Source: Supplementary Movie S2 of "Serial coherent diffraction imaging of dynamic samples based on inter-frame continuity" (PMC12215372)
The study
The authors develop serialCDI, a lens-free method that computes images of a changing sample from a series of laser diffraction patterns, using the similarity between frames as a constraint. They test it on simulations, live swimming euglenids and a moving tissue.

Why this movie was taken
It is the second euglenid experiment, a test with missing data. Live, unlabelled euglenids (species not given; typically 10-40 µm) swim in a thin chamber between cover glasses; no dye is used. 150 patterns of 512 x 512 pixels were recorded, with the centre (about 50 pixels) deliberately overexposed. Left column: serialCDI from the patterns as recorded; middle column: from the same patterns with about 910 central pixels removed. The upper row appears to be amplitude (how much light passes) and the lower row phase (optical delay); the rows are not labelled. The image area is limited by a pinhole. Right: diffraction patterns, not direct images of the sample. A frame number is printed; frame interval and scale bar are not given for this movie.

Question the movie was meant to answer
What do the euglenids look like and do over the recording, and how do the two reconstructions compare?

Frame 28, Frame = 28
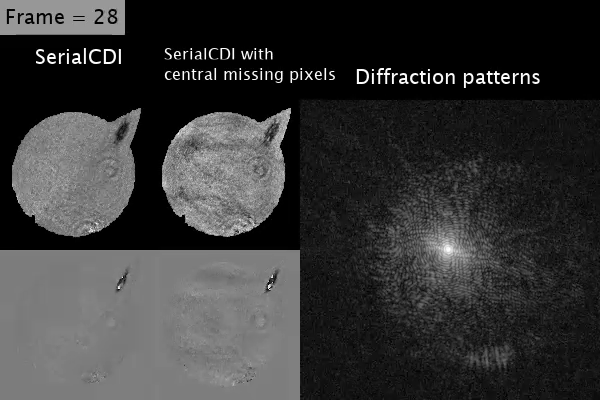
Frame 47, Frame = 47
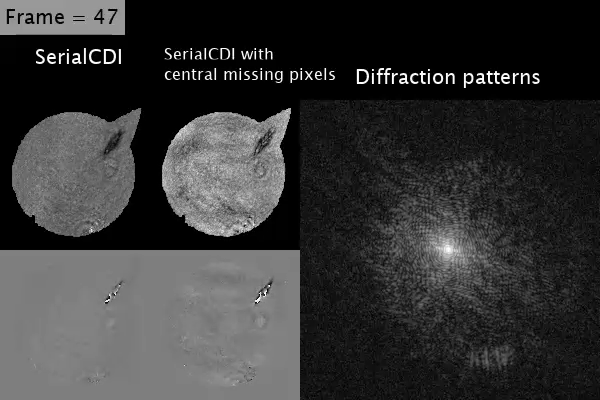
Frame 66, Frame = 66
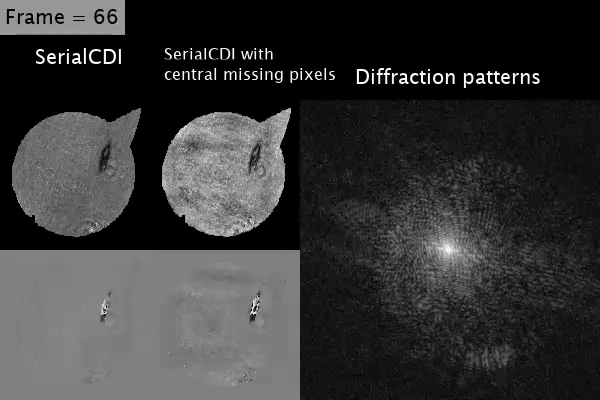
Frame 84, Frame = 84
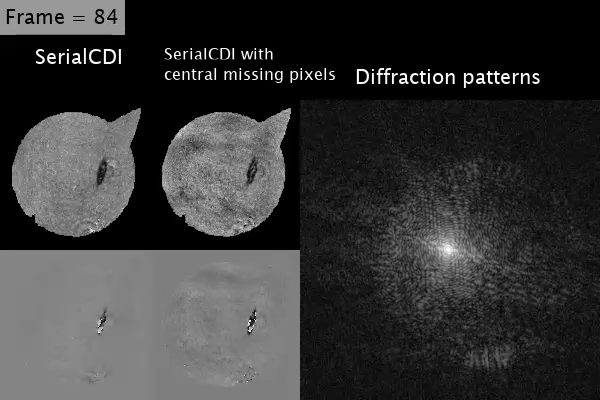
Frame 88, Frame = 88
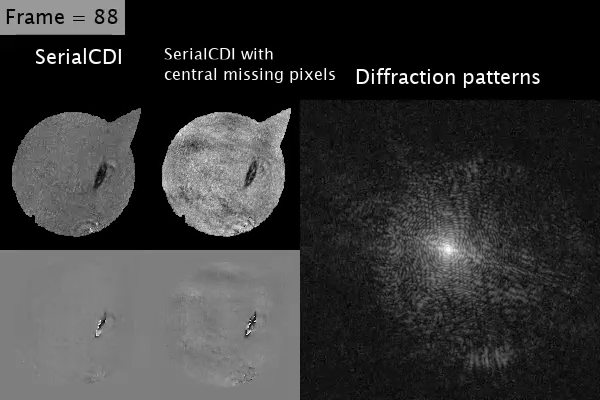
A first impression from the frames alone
Two nested rhythms: a heading swing of about 66 frames and a wobble of about 3.3 frames, roughly 20 wobbles per swing. Frames: the heading reverses near 40, 70 and 107 and settles near 135-140, swinging 11-14 degrees to either side, with a wobble of about 2 degrees to each side throughout. Both reconstructions show this, and the raw diffraction streak rotates with it. Established: Euglena gracilis rolls once per helix turn, with about 24 beats per turn in a model (PMC8075587). Inference: this looks like a helix seen from the side plus yaw at each flagellar beat, obtained without resolving the flagellum. From the travel in the notes (about three body lengths in 122 frames), one swing covers about 1.6 body lengths. A 12 degree helix of that pitch would have a radius of only about 0.05 body length, which gives a strict test. The cycle count is low (about two), and the wobble could be an alias of a faster beat.

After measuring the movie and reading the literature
One swimming euglenid swings slowly and wobbles fast
In one swimming euglenid (1 of 1 cell in this movie), the body swings about 12 degrees to each side roughly every 65 frames and also rocks about 2.5 degrees every 3.26 frames, with its front end moving most; this fits helical swimming plus a tug from an unseen front flagellum, but the fast rocking was not found in the paper's other euglenid movie and its true rate is unknown.

Limits first. This is one cell and about two slow cycles. Four tests the story needs are missing or failed: the frame rate is unstated, so aliasing cannot be excluded; the wobble was not found in the other euglenid movie; body roll could not be confirmed; and the flagellum is not visible.

What is seen in this cell is solid. Its heading swings 12 degrees to each side every 66-67 frames while its path sways by 2.2 pixels. The finder asked that sideways displacement trail heading by a quarter cycle with a radius near 0.05 body length. It trails by 102-113 degrees rather than 90, with a radius near 0.065. The test is broadly passed, not exactly.

On top is a fast rocking, a single line at 0.3071 cycles per frame and 2.5-3 degrees, explaining 84-88% of the residual heading. The two reconstructions share data, so the decisive check is the raw diffraction pattern: it rotates back and forth with the same period, amplitude and nearly the same phase, while debris stays still to about 0.01 pixel.

The rocking is rigid. Sideways motion grows almost linearly from rear to front, with a pivot about 0.21 body length behind centre. A sideways force at the front tip of a slender rod predicts about 0.17, which points to an anterior flagellum; that cause is inferred. If the cell rolls once per swing, planar rocking would split the line and vanish twice per roll, which does not happen. Without roll, planar rocking remains possible.

Timing decides the ratio. For the first experiment the text says 100 frames per second, but its figures spread 150 patterns over six seconds. At 100 fps this cell's wobble would be about 31 Hz and its turn about 1.5 Hz, against published Euglena values of 20-40 Hz and about 1 Hz. At 25 fps the line could be an alias and 'about 20 per turn' would fail. In Movie S1 one cell swings similarly (29 frames), but its weak fast line at 0.41 is not supported by the raw pattern, where two cells lower the sensitivity.

The source paper notes only helical paths in its first experiment, and the one figure of this experiment plots no path. The nearest paper opened, PMC8075587, already gives one roll and about 24 beats per helix turn in Euglena gracilis. Rossi et al. 2017, the likeliest precedent, could not be opened. What remains new is modest: reading a cell's rocking from raw diffraction, and its rigid pivot. Filming more cells at two stated frame rates would settle the rest.

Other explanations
1. Reconstruction or segmentation artefact. For: the two reconstructions share data. Against: the raw pattern rotates with the same period, amplitude and phase. 0.02.
2. Stage or camera vibration. Against: debris still to about 0.01 px; vibration would not rotate only the cell. 0.02.
3. Alias of a faster beat. For: rate unstated; S1 timing inconsistent; at 100 fps the S1 swing would be 3.4 Hz, whereas 25 fps gives 0.86 Hz, nearer the published roll, so a slow rate is possible for S1. Against: for S2 at 100 fps, beat, turn and speed are all plausible and the first alias would be 69 Hz. 0.4.
4. Body bending. Against: nearly linear, in-phase profile, stable width. For: slight flattening at the front in one reconstruction. 0.05.
5. Flat serpentine path rather than a helix. For: two cycles, projection only; body texture does not recur clearly at the swing period (correlation -0.05 to -0.10 at 60-65 frames); mid-body asymmetry fits 70 frames with R2 only 0.44, front and rear do not fit. Against: the paper calls first-experiment paths helical and euglenids normally swim so. 0.15.
6. Planar rocking fixed in a rolling body. Against: simulation gives two sidebands and amplitude nulls; the cell gives one central line (2.5-3.0 deg against sidebands 0.15-0.33) and never nulls. Valid only if the cell rolls once per swing, which is unverified; without roll, planar rocking is allowed.

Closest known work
Nearest opened: PMC8075587 (passages read). E. gracilis flagellar model: one body roll per helix turn, about 24 beats per turn, in stated agreement with Rossi et al. 2017; radius about 1.4 um on a 42 um cell (0.03 L); observed pitch about 0.7 L. Same: many beats nested in one turn, ratio near 20. Differs: here pitch 1.5-1.6 L, radius about 0.065 L, about twice both values; species unknown; flagellum unseen.
PMC7617974 (passages read): Chlamydomonas model, outer helix with fast swirls at the flagellar period; simulated, different organism.
PMC11588070 (passages read): E. gracilis beat 20-40 Hz, roll about 1 Hz, about 50 um/s, puller; no body wobble in the passages read.
Rossi et al. 2017 (not opened; the id I tried from memory, PMC5740643, was not in the open collection) likely contains beat-scale body motion, so novelty against it is unchecked.
LEFT AS NEW, in this one cell: reading the wobble from raw diffraction rotation, and the rigid pivot about 0.21 L behind centre.

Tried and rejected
S1 raw-pattern test for the wobble: nothing at 0.307 or 0.41 in frames 98-142 (p=0.60, 0.83); over all frames one ring gave an unrelated peak at 0.141 (p=0.013), the other nothing (p=0.38), while S2 as positive control gave 180x. Flagellum by phase folding: no signal at 0.307. Roll from texture: inconclusive. S1 as a second frame rate: one cell, 45 frames, contradictory timing, inconclusive. S1 tracking before frame 98 and in the D(r) panel failed. Absolute streak position: noisy because the streak is double.

